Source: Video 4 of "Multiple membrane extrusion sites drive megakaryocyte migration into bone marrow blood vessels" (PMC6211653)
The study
The authors image megakaryocytes, the parent cells of platelets, in the skull (calvarium) bone marrow of living, anaesthetised mice, then fix the same area and examine it by electron microscopy. They ask how megakaryocyte material gets from the marrow into the sinusoids, the marrow's blood vessels.

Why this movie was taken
It is the live light-microscopy part of one such correlative experiment. Irradiated wild-type mice received vWF-tdTomato bone marrow, so cells of the megakaryocyte lineage are red. Anti-glycoprotein 1b-AlexaFluor488 (green) was injected into the blood about 10 min before imaging; the caption points to two red megakaryocyte extensions positive for it within a sinusoid. Single panel, confocal. The dashed white lines are not explained; they probably mark the sinusoid edges. The printed clock runs from 0 to about 21 min 26 s; distinct frames are about 4.5 s apart (calculated from the clock). Scale bar 25 µm.

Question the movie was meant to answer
How do the megakaryocyte extensions inside the sinusoid behave over time, and how do the two compare with each other?

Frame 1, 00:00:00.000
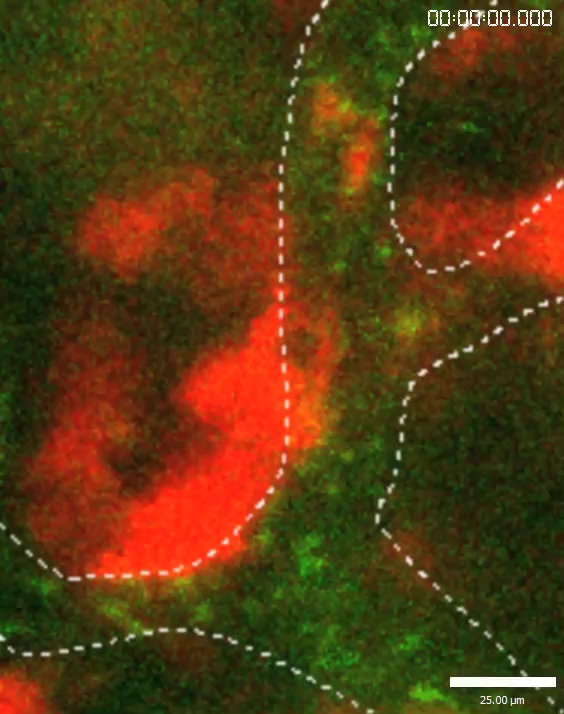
Megakaryocytes mature against the marrow's sinusoids, whose thin endothelium lets them push cytoplasm into the blood. In the classical model, microtubule-driven proplatelets elongate there and shear flow releases them, to become platelets. Other studies describe larger, thicker protrusions, so what enters the vessel, and how, is the point being probed. The vWF-driven tdTomato fills megakaryocyte-lineage cytoplasm, while the injected GP1b antibody should bind mainly surfaces exposed to blood, including circulating platelets, whose passage probably gives the diffuse, speckled label in the lumen.

At the start, an intensely tdTomato-positive mass about 70 µm long lies along the bend of the sinusoid wall, with little antibody over its marrow side. A narrow waist suggests two touching megakaryocytes, and the electron-microscopy reconstruction of the same cells shows two, each with its own nucleus. The mass bulges about 10–15 µm past the presumed vessel edge. The bulge carries GP1b signal at its luminal margin, as expected if that membrane meets blood, and a thin, fainter arm curves around a dark gap. Farther along the lumen lies a hook-shaped, GP1b-positive body about 25 µm long, with a pale limb near the wall and a brighter rod.

In the reconstruction, one long process leaves the nearer cell of the pair, and a third megakaryocyte along the same wall sends a short lobe through a narrow neck. These are probably the two extensions being compared; the hook may therefore combine the lobe with the far end of the long process. One frame cannot show whether either is growing, anchored or drifting.

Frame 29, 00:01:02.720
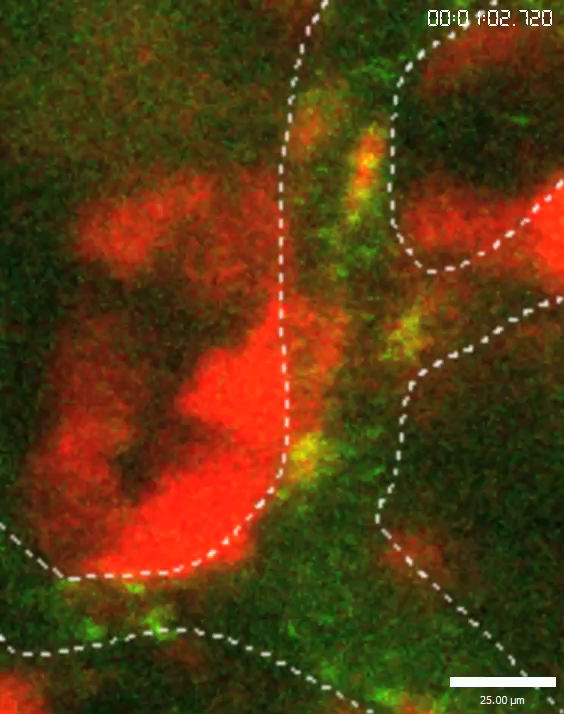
The hook-shaped body is held in place while it changes shape, which favours attachment over free drift: free cells in flowing sinusoids usually cross a field like this in seconds, yet it stays within about 10 µm of its starting place for a minute. An arch of tdTomato first joins its pale wall-side limb to its rod. By the end the arch has faded, a compact lobe shows against the wall, and the rod stands alone along the vessel with more GP1b signal. The lobe is probably the short extension of the neighbouring megakaryocyte. The rod may be the far end of the long process, since a faint GP1b-positive streak comes and goes between it and the bulge's arm. Shear probably helps align the rod, but a soft body turning through the focal plane could look the same, so fragmentation is not shown.

The bulge stays continuous with its megakaryocyte. Its thin arm broadens and the dark gap fills in, probably by cytoplasm moving in or folding. A GP1b-rich patch strengthens at its opposite end, either exposed megakaryocyte membrane or adhering platelets. Neither extension shows clear net elongation yet.

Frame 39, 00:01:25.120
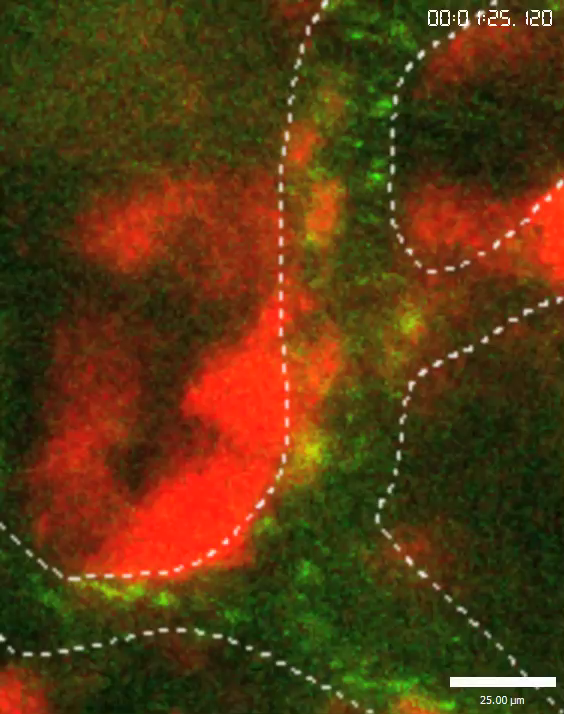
The rod behaves like a flexible, tethered body rather than a free fragment. Over about 18 s it shortens into a compact oval, then within about 4.5 s it swings roughly 7 µm toward the vessel wall. It ends almost end to end with the wall lobe, leaving only a narrow gap. That alignment could mean that the two are joined, but two neighbouring extensions lying in line would look the same. Changing blood flow or passing cells probably push the rod, because the move is abrupt and sideways; the shortening may be tilting rather than contraction. Its GP1b-rich edge shifts from one side to the other before dimming, which could mean rotation or platelets touching it transiently. The lobe keeps its place at the wall, as expected if it has its own attachment there.

The broad bulge remains attached to its megakaryocyte, but its luminal part narrows into a lobe and a darker gap partly reopens. The earlier filling was therefore probably flexing or movement through the plane, not lasting cytoplasmic inflow.

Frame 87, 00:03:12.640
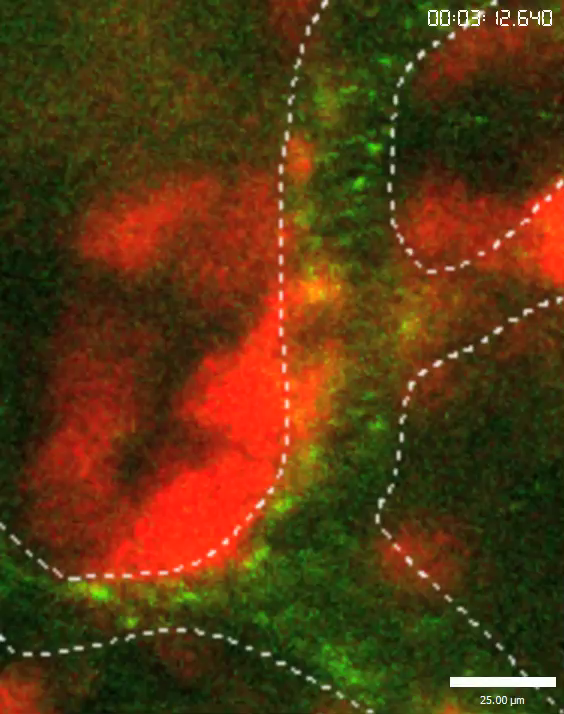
The rod folds back along the sinusoid wall toward the bulge, and by about 01:50 it has lost its outline beside the top of the bulge's arm. It covers roughly 15–20 µm, mostly in 35–50 s (about 0.4 µm/s). From about 02:10 the arm carries a rounded, tdTomato-rich end that stays there for around a minute. The rod was therefore probably the far end of the long process, which has now doubled back onto its own base; two separate bodies in contact would look similar. GP1b-positive streaks still fill the lumen beside it, so blood cells probably keep passing while the process is held.

The wall lobe drifts only about 5 µm toward the bulge, so about 30 µm now separates it from the rounded end. Only a faint, patchy band along the wall lies between them. Their independent movement fits two extensions rather than one that is being drawn out by shear.

The bulge remains broad and attached, with no lasting advance into the lumen. GP1b signal on both structures rises and falls, so it does not show progressive exposure of new membrane.

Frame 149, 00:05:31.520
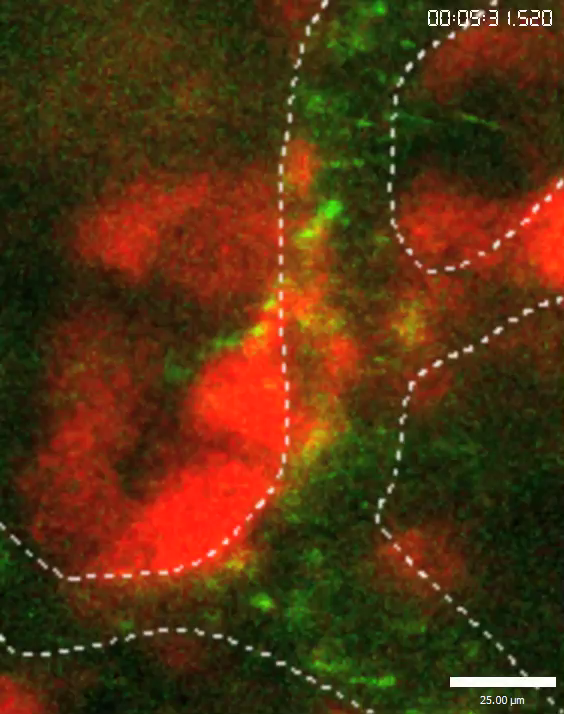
The long process begins to unfold again. Over about a minute its rounded end loosens into a patchy tdTomato- and GP1b-positive band, and by the end a strand from it reaches about 10 µm farther along the wall, to within about 5 µm of the wall lobe. Its base meanwhile forms an arm looping around a reopened dark gap. This looks like a soft process being straightened, probably by flow, because it extends without any matching advance of the bulge; movement into the optical plane could add to it. The nearly touching ends need not be joined, since the reconstruction of these cells places the lobe on a different megakaryocyte. The lobe stays put.

The bulge keeps its broad base, and its luminal edge ends only a few micrometres farther out, within its earlier fluctuation.

GP1b signal appears late along the megakaryocyte's marrow-side margin, outside the marked vessel. A similar patch appeared for a few seconds at about 03:46, so a brief focal shift onto neighbouring vessel or passing platelets is likelier than new surface.

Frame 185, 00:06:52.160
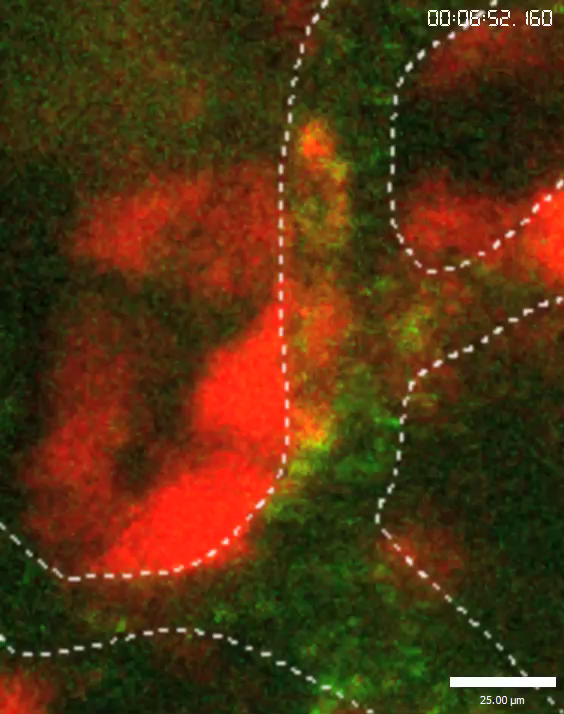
The long process keeps extending along the sinusoid wall until it meets the wall lobe. A GP1b-rich swelling on its strand moves about 8 µm toward the lobe between about 05:45 and 06:35 (near 0.2 µm/s) and comes to lie against it. The swelling then loosens into a dim loop beside the lobe, leaving a faint 8–10 µm gap next to the arm. Sliding of material along the process, unfolding of its far end, or adhering platelets carried with it could all explain the movement, and growth cannot be separated from unfolding in one plane.

The lobe itself shifts roughly 6 µm away from the bulge over about 27 s, then slips partly back. It is held but able to move, as a body on a narrow neck would be. Lobe and process together look like one body about 30 µm long, but this is probably contact between two extensions.

The bulge keeps its broad base and does not advance; its arm becomes a diffuse patch as the dark gap closes again. The marrow-side GP1b disappears within about 5 s, supporting a transient source, whereas the label at the bulge's far luminal margin persists, as expected for blood-exposed membrane.

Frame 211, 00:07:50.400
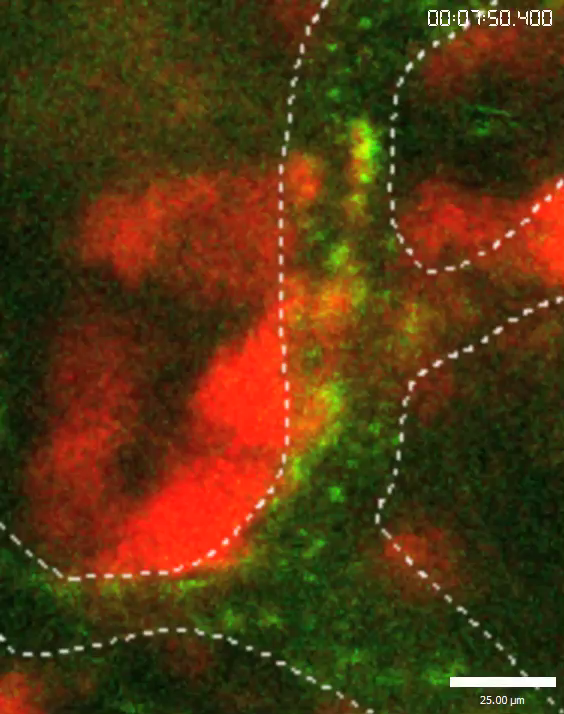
The far end of the long process swings off the wall into the flow and parts from the wall lobe. Its GP1b-rich loop first gathers against the tdTomato-rich lobe for about 20 s. From about 07:30 a gap opens between them, and by the end a GP1b-rich rod, about 15 µm long with some tdTomato, lies mid-lumen roughly 14 µm from the lobe. A patchy GP1b-positive chain runs from the bulge's arm toward this rod, so the rod is probably still held at the arm, though a string of adhering platelets would look similar.

The lobe, with little GP1b, stays compact and creeps about 6 µm back along the wall toward the bulge, so it is not simply being swept away. That the two can separate and move differently supports two extensions, each held by its own base, rather than one body splitting.

The bulge stays broad and attached. Its GP1b-rich far margin extends only a few micrometres, within its earlier range.

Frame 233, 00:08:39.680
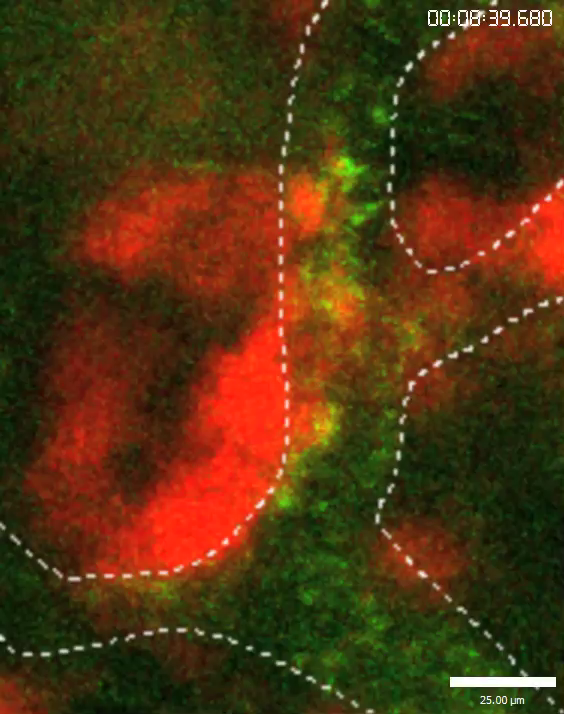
The long process shows its connection to the bulge, then swings back toward the wall. Between about 08:03 and 08:15, tdTomato runs along much of the mid-lumen strand from the rod down to the bulge's arm. Relative to GP1b, the strand's tdTomato is at least four times stronger than in platelets passing through the lumen. This argues for megakaryocyte cytoplasm rather than a string of platelets, and suggests that the rod is the far end of a process held at the arm, although overlap within the optical plane remains possible.

By the end the rod has shifted roughly 5 µm toward the wall lobe and nearly touches it, while the lobe itself creeps another 5–6 µm along the wall toward the bulge. Varying flow acting on a soft, tethered process probably explains the swing, which reverses the opening near 07:30 and is not a step toward release. Small GP1b-positive spots appear and rearrange along the strand, probably platelets passing or briefly sticking.

The bulge stays broad and attached. Its far luminal margin dims, then gathers into a compact, GP1b-edged lobe, but gains no lasting length.

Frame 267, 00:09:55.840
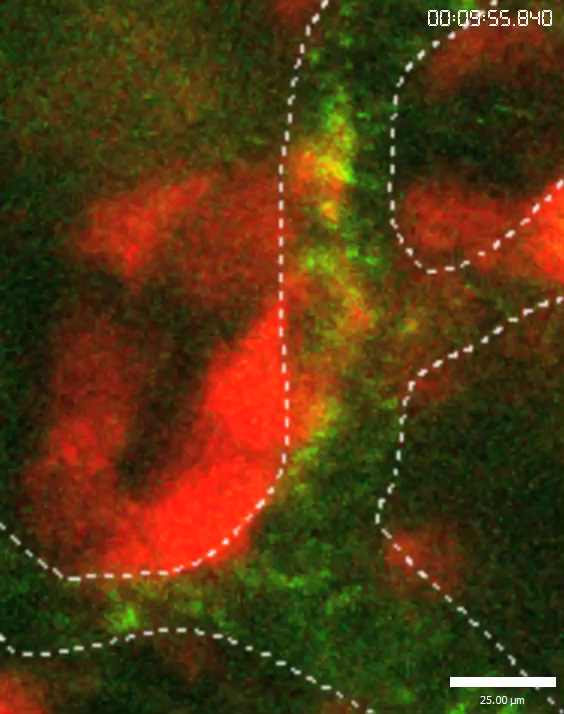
The far end of the long process comes to lie against the wall lobe, so the two look like one body. The rod reaches the lobe by about 08:53, forming a compact, doubly labelled piece roughly 17 µm long. It next bends into a two-limbed loop, plainest near 09:42, and by the end the combined body lies along the vessel, about 30 µm from end to end. This is probably the flexible process folding beside the lobe rather than elongation, though the newest, mostly GP1b-positive end could be adhering platelets.

The tdTomato-rich lobe has meanwhile moved 8–10 µm away from the bulge, undoing its earlier creep. This back-and-forth suits a body that can swing about a held neck.

GP1b-positive material nearly bridges the lobe and the arm around 09:17, but a gap of about 7 µm returns, so the process's middle stretch has probably thinned or left the plane. GP1b on the arm brightens and dims repeatedly, consistent with platelet contact or motion through the plane.

The bulge stays attached by its broad base; its compact lobe softens into a sloping margin without advancing.

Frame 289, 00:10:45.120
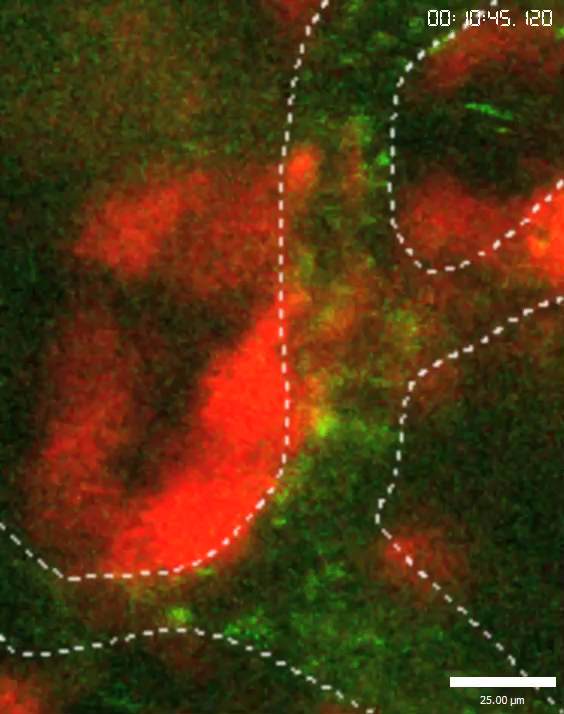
The long process and the wall lobe part again, while the tdTomato-rich lobe stays within a few micrometres of the same place on the wall. The mostly GP1b-positive end beyond them dwindles by about 10:04, quickly enough to suit departing platelets or folding. Until about 10:29 lobe and process form a compact, doubly labelled body. A cleft appears by 10:36, and by 10:45 a small, tdTomato-rich lobe with little GP1b lies about 12 µm from a faint strand in mid-lumen.

This repeats the parting near 07:30, which later reversed, so the process has probably swung into the flow again. The lobe's hold while the strand leaves it suggests that it has its own attachment, as its neck in the reconstruction would provide. The strand is faint because it has probably tilted out of focus; shedding is not shown.

The bulge keeps its broad base without advancing. Its arm becomes diffuse, and GP1b concentrates at its far margin, probably through membrane folding or platelet contact.

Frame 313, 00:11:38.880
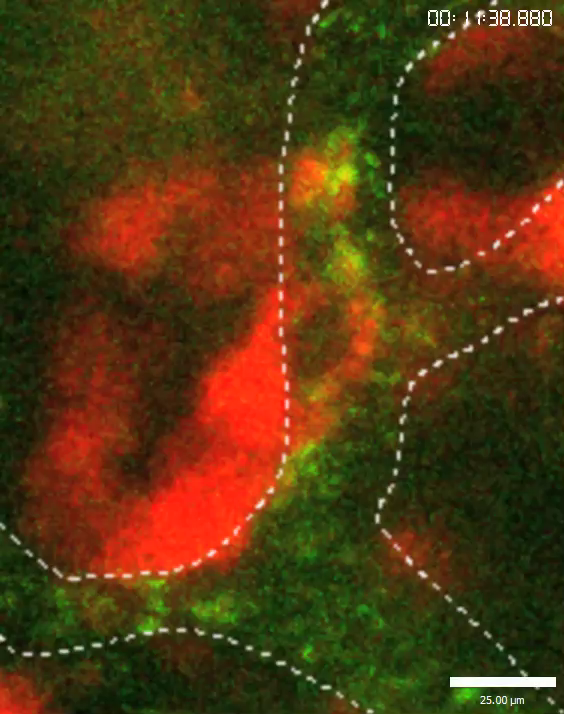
The long process regains brightness in mid-lumen and swings shut against the wall lobe again, so the material faint at 10:45 had probably tilted out of the plane rather than been shed. Its far end gains GP1b signal by 11:03 and condenses into a doubly labelled rod about 15 µm from the lobe at 11:12. Around 11:16, tdTomato runs almost unbroken from this rod down to the bulge's arm, again suggesting that the rod is held there. By 11:30 it has swung back against the lobe, which barely moves throughout; flow probably drives the swing.

The arm also re-forms from a diffuse patch, from about 11:12, into a tdTomato-positive loop arching some 20 µm into the lumen around a dark gap, its base still continuous with the megakaryocyte. As the rod moves in, the arm bows out, as expected if both belong to one flexible process whose length stays about the same. A bright GP1b patch on the loop's outer bend at 11:30 is largely gone 9 s later, which suits brief platelet contact or rotation. The bulge's broad base holds its place.

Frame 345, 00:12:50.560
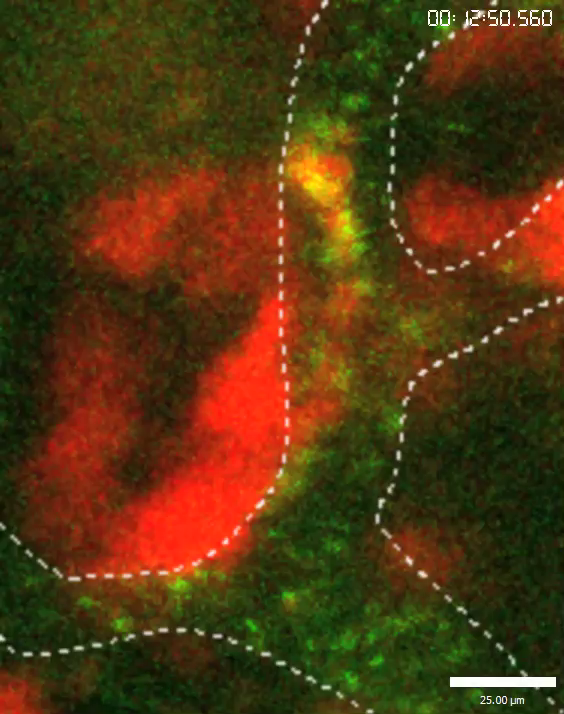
The long process straightens and shows its full course again. The bulge's arm first stays bowed into the lumen, peaking in a GP1b-rich bend near 12:03 and partly looping again at 12:14, while its far end is pressed into a compact, GP1b-rich body with the wall lobe. The arm then straightens and draws a few micrometres back toward the wall. By 12:39 a doubly labelled strand runs almost unbroken from that body through the arm to the bulge. Some of the course missing at 11:38 was therefore probably thin or out of plane, though overlapping processes remain possible.

By 12:50 the compact body has a GP1b-rich tail and spans about 30 µm, ending only a few micrometres from the arm. The lobe has scarcely moved, so the tail is probably the process unfolding or swinging into the plane rather than growth. Because the lobe overlaps the process here, this view alone cannot tell whether they are joined.

The bulge keeps its broad base, while its dark gap fills with diffuse signal, as in earlier cycles.

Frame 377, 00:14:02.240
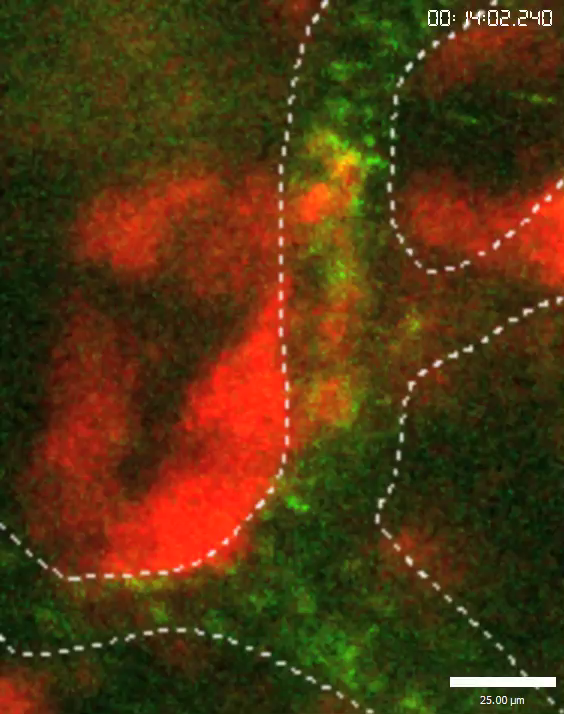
The long process is now seen as one flexible strand that passes beside the wall lobe. From about 13:01, for about a minute, it runs with patchy brightness some 65–70 µm from the bulge's arm through mid-lumen, and its GP1b-rich far end bends back toward the wall beyond the lobe. Its tdTomato remains clearly above the lumen along the whole course, with several times more tdTomato relative to GP1b than passing platelets carry. A string of platelets alone is therefore unlikely, though overlapping processes could still mimic continuity.

The lobe stands apart from the strand, by about 10 µm at 13:15. From then until 14:02 it slides roughly 10 µm along the wall toward the bulge, while the bent end of the process moves much less. Their different movements make separate attachments likely, although a hairpin in one process could look similar at a single time point.

The bulge stays attached, but its flank facing away from the lobe draws back about 4 µm as its GP1b-edged, rounded end shifts toward the lobe. This could be slow withdrawal of cytoplasm or movement out of the plane.

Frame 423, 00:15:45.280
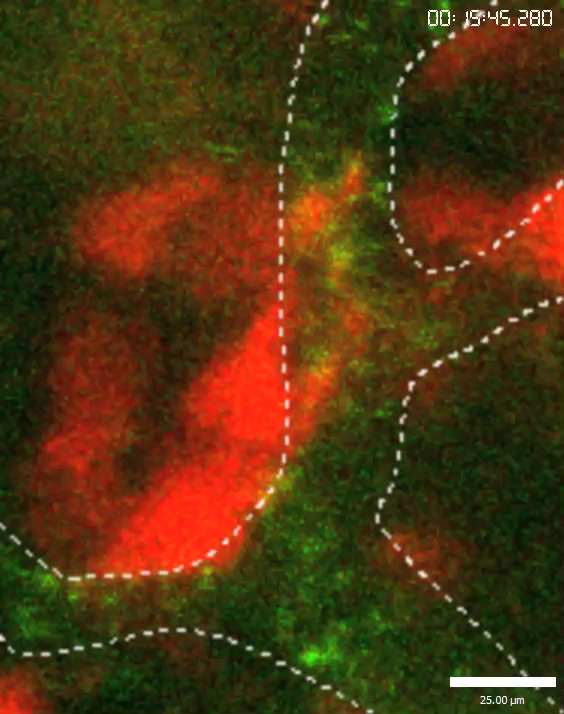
The long process keeps flexing without growing or breaking. Its bent far end tightens into a GP1b-rich hook against the wall lobe by 14:53, closes over it by 15:11, then reopens; by 15:45 the lobe and a short tdTomato-positive prong meet near the wall. The lobe shifts only about 3 µm, still behaving as a held body.

GP1b largely leaves the prong in the last 18 s while its tdTomato remains. Much of the earlier brightness may therefore have been briefly adhering platelets, though membrane turning out of plane could also explain it.

The strand toward the bulge is patchy around 15:11, then shows again as a bowed, doubly labelled path. Its return supports a persistent process held at the bulge, although overlap is not excluded. The arm's rounded lobe meanwhile thins into an oblique streak against the bulge, probably pulled or turned by flow, since the whole path still spans about 70 µm. The bulge's base holds its place.

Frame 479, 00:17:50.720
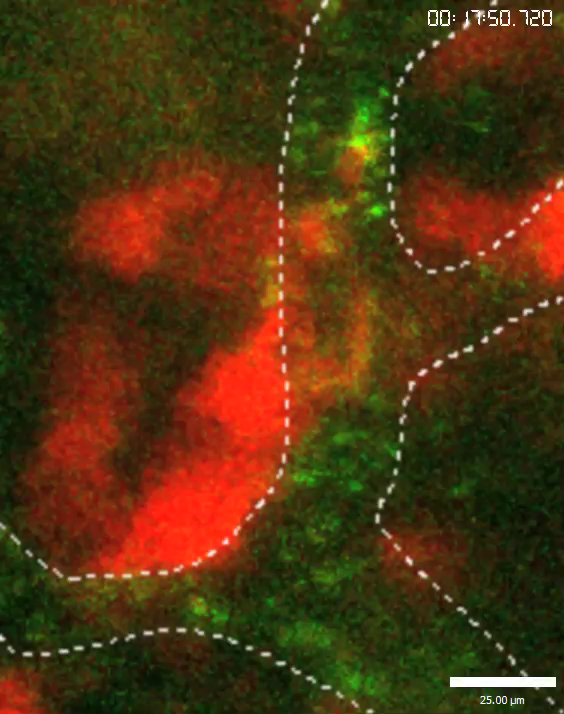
The far end of the long process draws away from the wall lobe, and this is the nearest it has come to looking ready to release a piece, though release is not shown. Around 15:54–16:07 the process still bows out as a doubly labelled strand between the lobe and the bulge. Its end first closes with the lobe into a compact oblique body near 16:27, with GP1b concentrated at the outer end. By 17:08 this has drawn out into a beaded shape, and by 17:30 about 8 µm of dim lumen separates a small tdTomato-positive outer piece from the lobe. The outer piece then changes place by only a few micrometres for at least 20 s, while the lobe has shifted about 5 µm toward the bulge. A stretch that is thin or out of plane probably holds the piece, or it adheres. Much of the GP1b beyond it at the end could be platelets.

The arm turns diffuse, then re-forms by 17:50 as a hook around a dark gap, without a continuous strand to the outer piece. The bulge remains attached, but its far flank loses tdTomato and draws back about another 3 µm, by cytoplasmic withdrawal or slow movement out of the plane.

